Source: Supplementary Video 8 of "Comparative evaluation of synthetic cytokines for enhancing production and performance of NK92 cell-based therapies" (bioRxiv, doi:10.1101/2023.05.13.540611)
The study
The authors transduce the human natural killer-like line NK92 with membrane-bound or soluble synthetic cytokines and compare growth, killing of tumour cells and effects on neighbouring cells.

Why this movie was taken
It belongs to a set of co-culture killing assays, one per NK92 line. Here the NK92 carry the empty backbone vector for soluble cytokines (no cytokine), the control for the soluble-cytokine lines. NK92 were kept without IL2 for 1 day, then mixed with K562 human tumour target cells at about 3 NK92 per K562. K562 express mScarlet-I (red); NK92 carry mNeonGreen (green); DAPI in the medium (blue) is a viability stain that labels dead cells. The display colours are inferred from the reporters and filters. Single field, 10x objective, clock from 0h00m to 4h00m. Imaging was every 5 min, but the file has 25 frames, so probably about 10 min per frame. No scale bar. The white boxes are drawn on and not explained.

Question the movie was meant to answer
What happens to the K562 and the control NK92 cells, including their DAPI staining, over 4 h of co-culture?

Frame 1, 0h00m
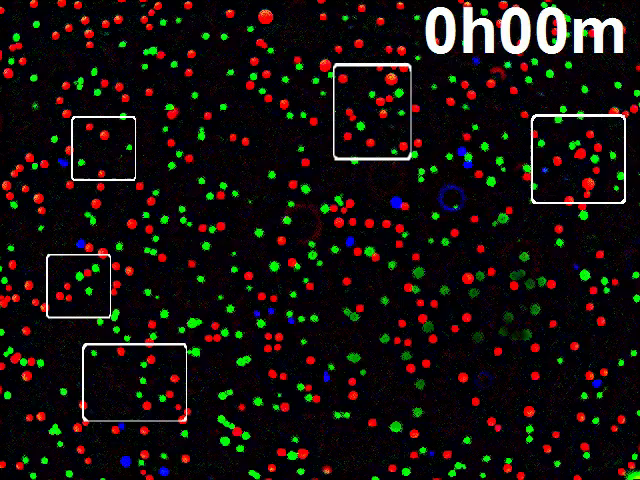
NK92 killer cells and K562 leukaemia targets have just been mixed, and most still sit apart as intact single cells. K562 carry almost no MHC class I, so they give little inhibitory signal to NK cells and are classic NK targets. In other work, an NK92 cell that touches one forms a synapse, polarises its lytic granules and releases perforin and granzymes. The target's membrane then fails or the cell enters apoptosis; once the membrane leaks, cytosolic mScarlet-I can escape and DAPI can reach the DNA. NK92 also depend on IL2 for survival and cytotoxicity. These control cells make no synthetic cytokine and have had a day without IL2, so the movie asks how much killing remains and whether the NK92 themselves start dying.

At the start, nearly all K562 are round and keep their mScarlet-I, and NK92 keep mNeonGreen. NK92 are scattered singly or in small clumps, and only a few touch a target. The roughly twenty DAPI-positive cells mostly lack either reporter, so they probably died before filming and their origin is unclear. One patch of NK92 looks dim and blurred while K562 among them are sharp and DAPI is absent, so an optical difference in the mNeonGreen channel is likelier than sick cells. The two cell types look similarly numerous here, below the stated 3:1 ratio.

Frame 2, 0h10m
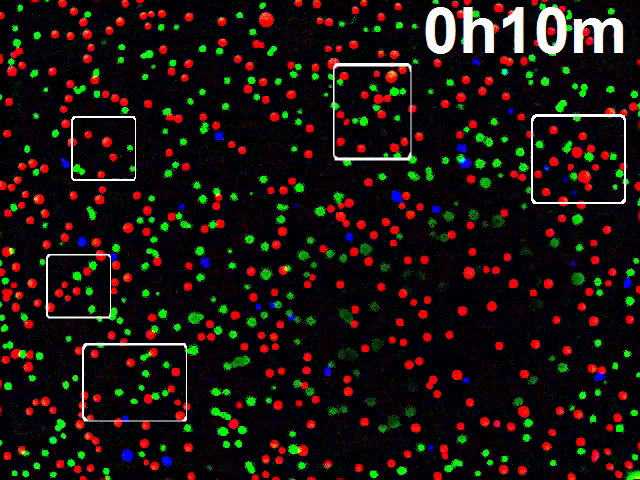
The co-culture is still settling and making first contacts, with no clear wave of killing. More K562 have come to rest on the bottom, and the large out-of-focus rings seen at the start are gone, as expected when suspended cells sink into the focal plane. A few more NK92 now touch or overlap K562, but nearly all K562 stay round and keep their mScarlet-I. Target recognition may have begun, but these frames cannot tell a synapse from a chance contact.

Several extra DAPI-positive cells have appeared, mostly without either reporter and not replacing an identifiable K562, so they are probably already-dead cells that sank into view. One small spot carries both mNeonGreen and DAPI, which could be a dying NK92 or two overlapping cells.

The dim, broad NK92 patch has grown while K562 beside it stay sharp and its cells lack DAPI, so an optical cause remains likelier than reporter loss or death.

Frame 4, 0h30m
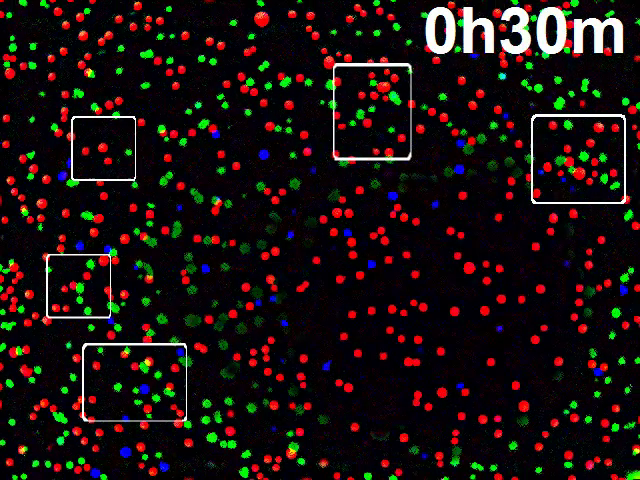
The K562 are still largely alive: nearly all remain round and keep their mScarlet-I after 30 min with the NK92. More NK92 now overlap K562, and one pair toward the upper left has stayed together for the whole interval, longer than expected for a passing bump. This fits synapse formation. A small DAPI spot now lies against that pair, but which cell it belongs to is unclear.

A few NK92 now carry DAPI while keeping some mNeonGreen, so their membranes may be starting to leak. IL2 withdrawal could explain this, though overlap with a dead cell could too. Other new DAPI-positive cells lack reporter and probably drifted or sank in.

The zone without visible NK92 has spread across the centre. It is not a death wave: mNeonGreen blurs and fades progressively while DAPI does not rise and K562 stay sharp. A focus or optical fault in the mNeonGreen channel is likely, so NK92 loss and contacts cannot be judged there.

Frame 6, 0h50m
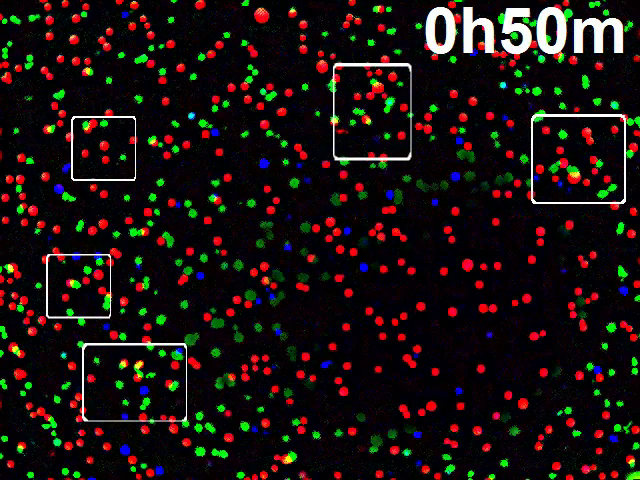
NK92 are now engaging K562 in lasting contacts, still with little completed killing. In the lower-left box, two K562 have kept an NK92 overlapping them for 20 min, and one of those NK92 now looks stretched along its target. In the box above, an NK92 reached a K562 by 0h40m and is still attached. This persistence favours adhesion and probably synapse formation, though granule release cannot be seen. That last target looks faintly DAPI-tinged, perhaps from early membrane leakage, but a neighbouring K562 with no obvious NK92 overlap is tinged too. Nearly all K562 remain round and mScarlet-I-positive.

Several small NK92 carrying both mNeonGreen and DAPI have stayed double-positive as single objects. This makes chance overlap less likely and favours dying NK92, possibly from IL2 withdrawal.

Along the left margin of the dim zone, NK92 have become brighter and sharper again. Dead cells would not recover this way, which strengthens the optical explanation.

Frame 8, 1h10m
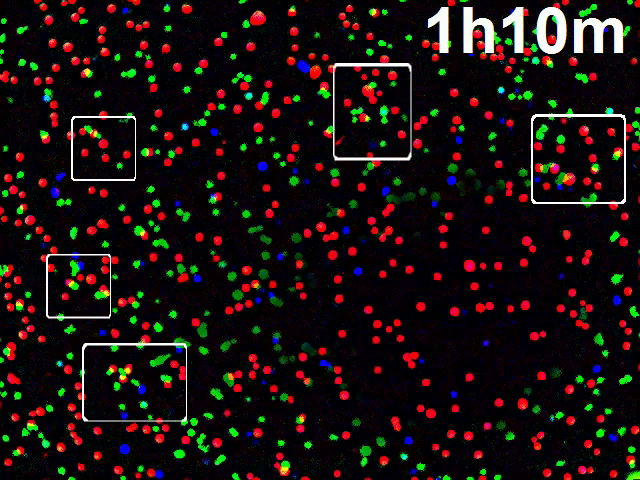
Killing by the control NK92 now looks under way but slow: contacts are consolidating and a target appears to be losing membrane integrity. In the far-right box, a K562 near the large NK92-bound target turns clearly DAPI-positive while still round and mScarlet-I-positive, with an NK92 beside it at 1h10m. DAPI reaching the DNA before the cytosolic protein escapes would fit a small membrane leak, possibly made by perforin. The tinged K562 in the middle-left box also keeps its NK92 and its stain. Another tinged K562 sits in the dim zone, where partners cannot be judged, so spontaneous death remains possible.

In the lower-left box, NK92-K562 pairs have drawn into one cluster, consistent with motile NK92 pulling on adherent targets. Just below, an NK92 without an obvious target acquires DAPI by 1h10m, favouring target-independent death, probably from IL2 withdrawal.

The large new DAPI-positive cell beside the upper-central box replaces no visible K562, so it probably sank or drifted in. Most K562 remain intact.

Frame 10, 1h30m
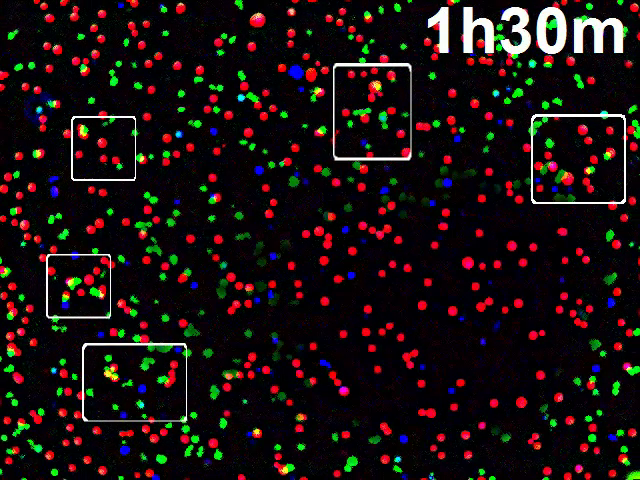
Killing by the IL2-starved NK92 stays slow, with strong DAPI uptake in only a few K562. Near the lower edge of the dim zone, a round K562 that was at most faintly stained becomes clearly DAPI-positive by 1h30m while keeping its mScarlet-I, so DAPI is reaching its DNA before the reporter is lost. NK92 cannot be judged reliably there, so perforin injury and spontaneous death both remain possible. In the far-right box, the DAPI-positive K562 is also still round and mScarlet-I-positive after 20 min, which suggests slow leakage rather than sudden lysis.

Some NK92 are dying too. On the right side of the lower-left box, an NK92 attached to a K562 gradually takes up DAPI, so NK92 death is not confined to cells without a target.

The NK92 remain motile. In the middle-left box, one appears to travel from the top of the box past the NK92-bound target to another K562 by 1h30m. A DAPI-positive dead cell moves with it, probably towed by adhesion, so that stain does not show a new kill.

The compact lower-left cluster and the NK92 on the large upper-central target persist without obvious DAPI uptake by these K562, so lasting contact has not yet meant visible death.

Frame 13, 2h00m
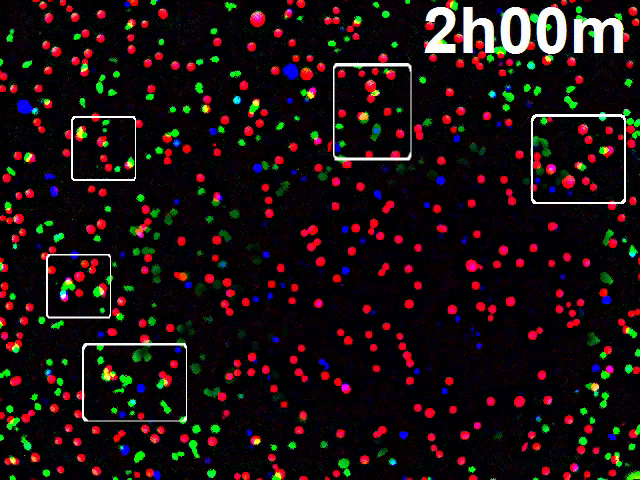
Killing by the control NK92 continues at a low level, with DAPI entering a few more NK92-bound K562. An NK92-bound K562 just beyond the large dead cell beside the upper-central box becomes strongly DAPI-positive by 1h40m and stays so at 2h00m. Another K562, in an NK92 cluster on the left edge of the dim zone, becomes clearly stained by 2h00m. Both stand out well above other K562, yet keep their shape and mScarlet-I, which fits slow leakage, perhaps through perforin damage. The DAPI-positive K562 in the far-right box has likewise not lysed after 50 min.

A faint DAPI tinge is meanwhile building in most K562, with or without an NK92 and equally inside the dim zone; its median is now about 2.5 times the starting value. Such an even rise fits dye uptake better than killing, so faint staining of a K562 is no longer evidence of a hit.

Contact does not guarantee death: on the large upper-central target, the NK92 slides round to the junction with a smaller K562 and stays there, and the large cell remains round without strong staining.

In the middle-left box, the triple-positive spot is weak evidence of a kill, because the towed dead cell has moved onto an NK92-K562 pair. A large DAPI-positive cell at the upper left sharpens from a blurred ring, supporting the view that some dead cells simply sink into focus.

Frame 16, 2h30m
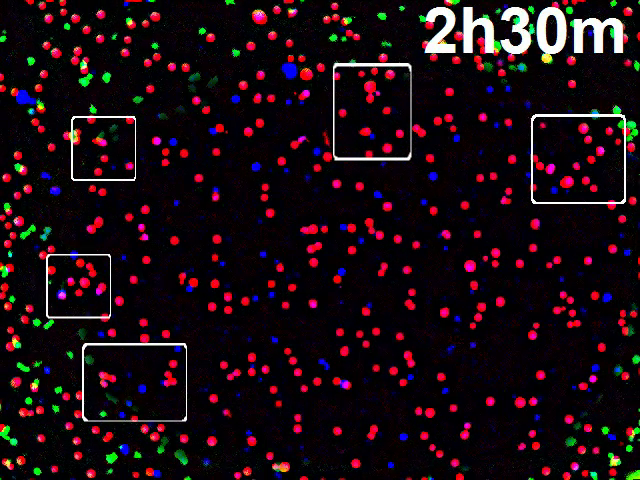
The clearest contact-linked target injury so far occurs just beyond the upper-left box. An NK92 reaches an unstained K562 there at 2h00m, stays on it, and the target takes up DAPI from 2h10m, staining strongly by 2h30m while still round and mScarlet-I-positive. Neighbouring K562 without an NK92 stay weakly stained, so a perforin leak is probable, although granule release is not seen. In the middle-left box, an NK92-bound K562 on the right side also shows DAPI from 2h10m. Elsewhere most K562 stay round with slowly rising faint stain, and the lower-left targets survive prolonged contact without strong uptake.

The sudden disappearance of NK92 between 2h20m and 2h30m is not mass death. About half of the visible NK92, most of them DAPI-negative, lose mNeonGreen together across several boxes, without a matching rise in DAPI. In the lower-left box, a double-positive NK92 apparently leaves only its DAPI-stained nucleus visible, and so does the dying NK92 on the right-hand cluster. The imaging fault has evidently spread, so contacts there can no longer be scored, and some DAPI-only cells in the dim zone may be dead NK92.

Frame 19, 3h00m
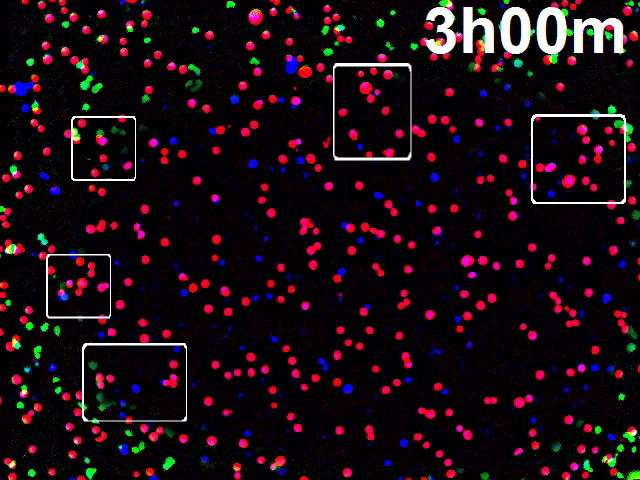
DAPI keeps rising in almost every K562, including those without a visible NK92, while their number, shape and mScarlet-I hardly change. The stain therefore mostly does not report completed killing, and only sudden rises in single cells remain informative. In the lower-left box, a K562 in the right-hand cluster, which was largely unstained at 2h30m, takes up DAPI by 2h40m and stays round and positive at 3h00m. This fits delayed membrane damage after prolonged NK92 contact. Only the DAPI-stained nucleus of the dying NK92 is still visible against that cluster, beside a different K562, so spontaneous death remains possible.

At the left margin, where mNeonGreen is still readable, an elongated NK92 appears to move onto neighbouring K562 by 2h40m and joins a tight cluster. The NK92 therefore still seek and hold targets. All three signals overlap there at 3h00m, too crowded to call a kill.

A DAPI-positive NK92 nearby persists, and a smaller double-positive object appears by 2h50m, suggesting that NK92 death continues, probably from IL2 withdrawal. Faint NK92 reappear in several boxes, supporting an imaging cause for their sudden loss. In the middle-left box, the triple-positive spot separates into a dead cell beside a DAPI-tinged K562, somewhat strengthening the case for target injury.

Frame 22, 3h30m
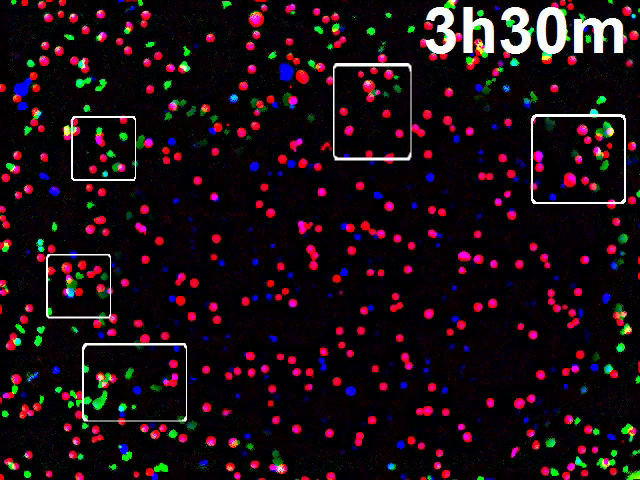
The control NK92 are alive and still engaging targets, while most K562 remain round and mScarlet-I-positive. Between 3h10m and 3h20m, many NK92 regain mNeonGreen together in four of the boxes and only weakly in the upper-central one. Cells could not remake the protein that fast, so this firmly supports an imaging cause for their disappearance. The centre is still unreadable.

In the lower-left box, NK92 are again visible on the left-hand K562 cluster, whose targets remain largely unstained, so prolonged contact often fails to kill. The DAPI-positive K562 in the right-hand cluster has only a dim NK92 nearby, leaving perforin injury unproven. Several free NK92 there gather into an elongated clump by 3h30m, probably through motility and mutual adhesion.

A nucleus in that box that had looked DAPI-only regains mNeonGreen, supporting NK92 death. The towed dead cell in the middle-left box also becomes double-positive; it may be a dead NK92, although a live one lies against it.

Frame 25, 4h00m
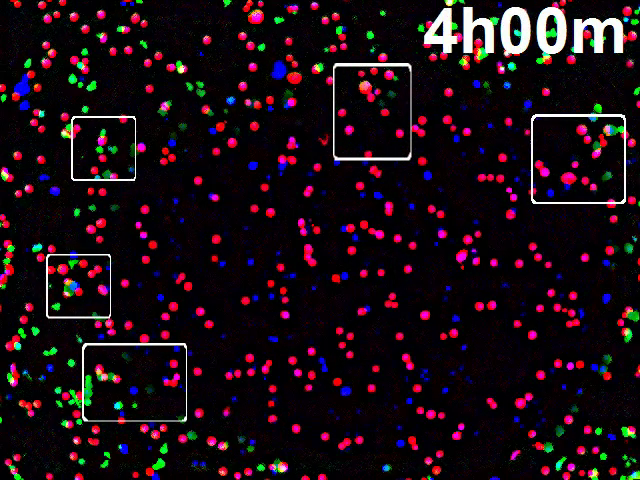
By 4 h, the control NK92 still move and cluster, but they have not cleared the targets: most K562 stay round and keep their mScarlet-I. In the lower-left box, the elongated NK92 clump loosens and re-forms as a column by 4h00m, while the left-hand targets stay intact. In the upper-central box, mNeonGreen spreads over the large K562 at 3h50m and shrinks again by 4h00m, as if an NK92 crawled over it; the target remains round despite this contact.

Well inside the dim zone, a large, strongly DAPI-positive K562 has lost its round outline and is irregular by 4h00m, with a small mScarlet-I fragment beside it. This may be late apoptotic break-up, but small neighbouring cells also drift against it, and NK92 are unreadable there, so its cause is unknown.

In the middle-left box, the towed dead cell shifts around its NK92 and looks mainly DAPI-positive again, weakening its reading as a dead NK92. Almost every K562 is now DAPI-tinged, with a median stain more than four times that at the start. Because the staining is graded, without a clear division into bright and dark cells, and is similar with and without readable NK92, these images give no reliable kill count.

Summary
NK92 killer cells find K562 targets by moving and adhering, then kill by delivering perforin and granzymes across a synapse (known from other work; not visible here). DAPI enters once a membrane leaks. At 0h00m, most NK92 and K562 were separate and intact. By 0h50m, several NK92 had held K562 for about 20 min, and by 1h30m NK92 and targets had formed compact clusters. From about 1h10m, a few K562 took up DAPI far above the rest, several with an NK92 attached, but they stayed round and kept mScarlet-I, suggesting slow leakage rather than abrupt lysis. The clearest case, just beyond the upper-left box, became stained within 10 to 20 min of NK92 contact and strongly so by 2h30m. One K562 in the dim zone may have begun to fragment by 4h00m. NK92 positive for both mNeonGreen and DAPI appeared by 0h30m, probably dying after IL2 withdrawal. Separately, a faint DAPI tinge rose steadily in almost all K562 over the 4 h. The widespread mNeonGreen loss was mainly an imaging fault: many NK92 reappeared together by 3h20m.

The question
The movie answers this partly. The number of mScarlet-I-positive K562 falls by only about 5% between 0h10m and 4h00m, so the control NK92 do not clear them. At least four NK92-contacted K562 become strongly DAPI-positive (1h00m to 2h30m), which is compatible with limited killing but does not prove its cause. Some NK92 also become DAPI-positive, while others remain active at 4h00m. A kill rate cannot be given: NK92 are unreadable across the centre, the DAPI tinge of K562 is general, and dead cells settle or drift in. In the companion K562-only movie almost all targets stay DAPI-dark for 4 h. With NK92 making eIL12 or eIL15, about a fifth stain brightly while over a third stay dark, as expected for cell-by-cell killing. Here the staining is graded across nearly all targets instead. Dye and display settings may differ between movies.

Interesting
First, prolonged contact often leaves K562 intact, as in the left-hand lower-left cluster and on the large upper-central target. In other work, a day without IL2 lowered the activating receptor NKp30 on NK92 and impaired their lysis of K562, which display its ligand B7-H6 [PMC11063289]. IL2-starved NK92 may therefore adhere but trigger too weakly to release granules. Confidence is moderate for the contacts, low for the mechanism. Imaging NKp30, lytic granules and CD107a with and without IL2 would test it.

Second, the DAPI tinge rises from the first half hour onward in K562 throughout the field, with or without visible NK92, while mScarlet-I persists. Low-level DAPI entry into living cells, or more dye in this well, seems likelier than mass killing. However, the K562-only movie lacks the rise, so a diffuse effect of the NK92 or sublethal damage remains possible. Confidence is moderate that it is not mass killing. Matched dye and exposure, a less permeant dye, NK92-conditioned medium and perforin-deficient NK92 would separate these.

Third, NK92 acquire DAPI both without an obvious target, as below the lower-left cluster by 1h10m, and while attached to one, as on the right of the same box from 1h10m. This suggests death that does not depend on target contact. Confidence is moderate for NK92 death, low for IL2 withdrawal as its cause. NK92 alone, with or without IL2 and with caspase reporters, would test this.

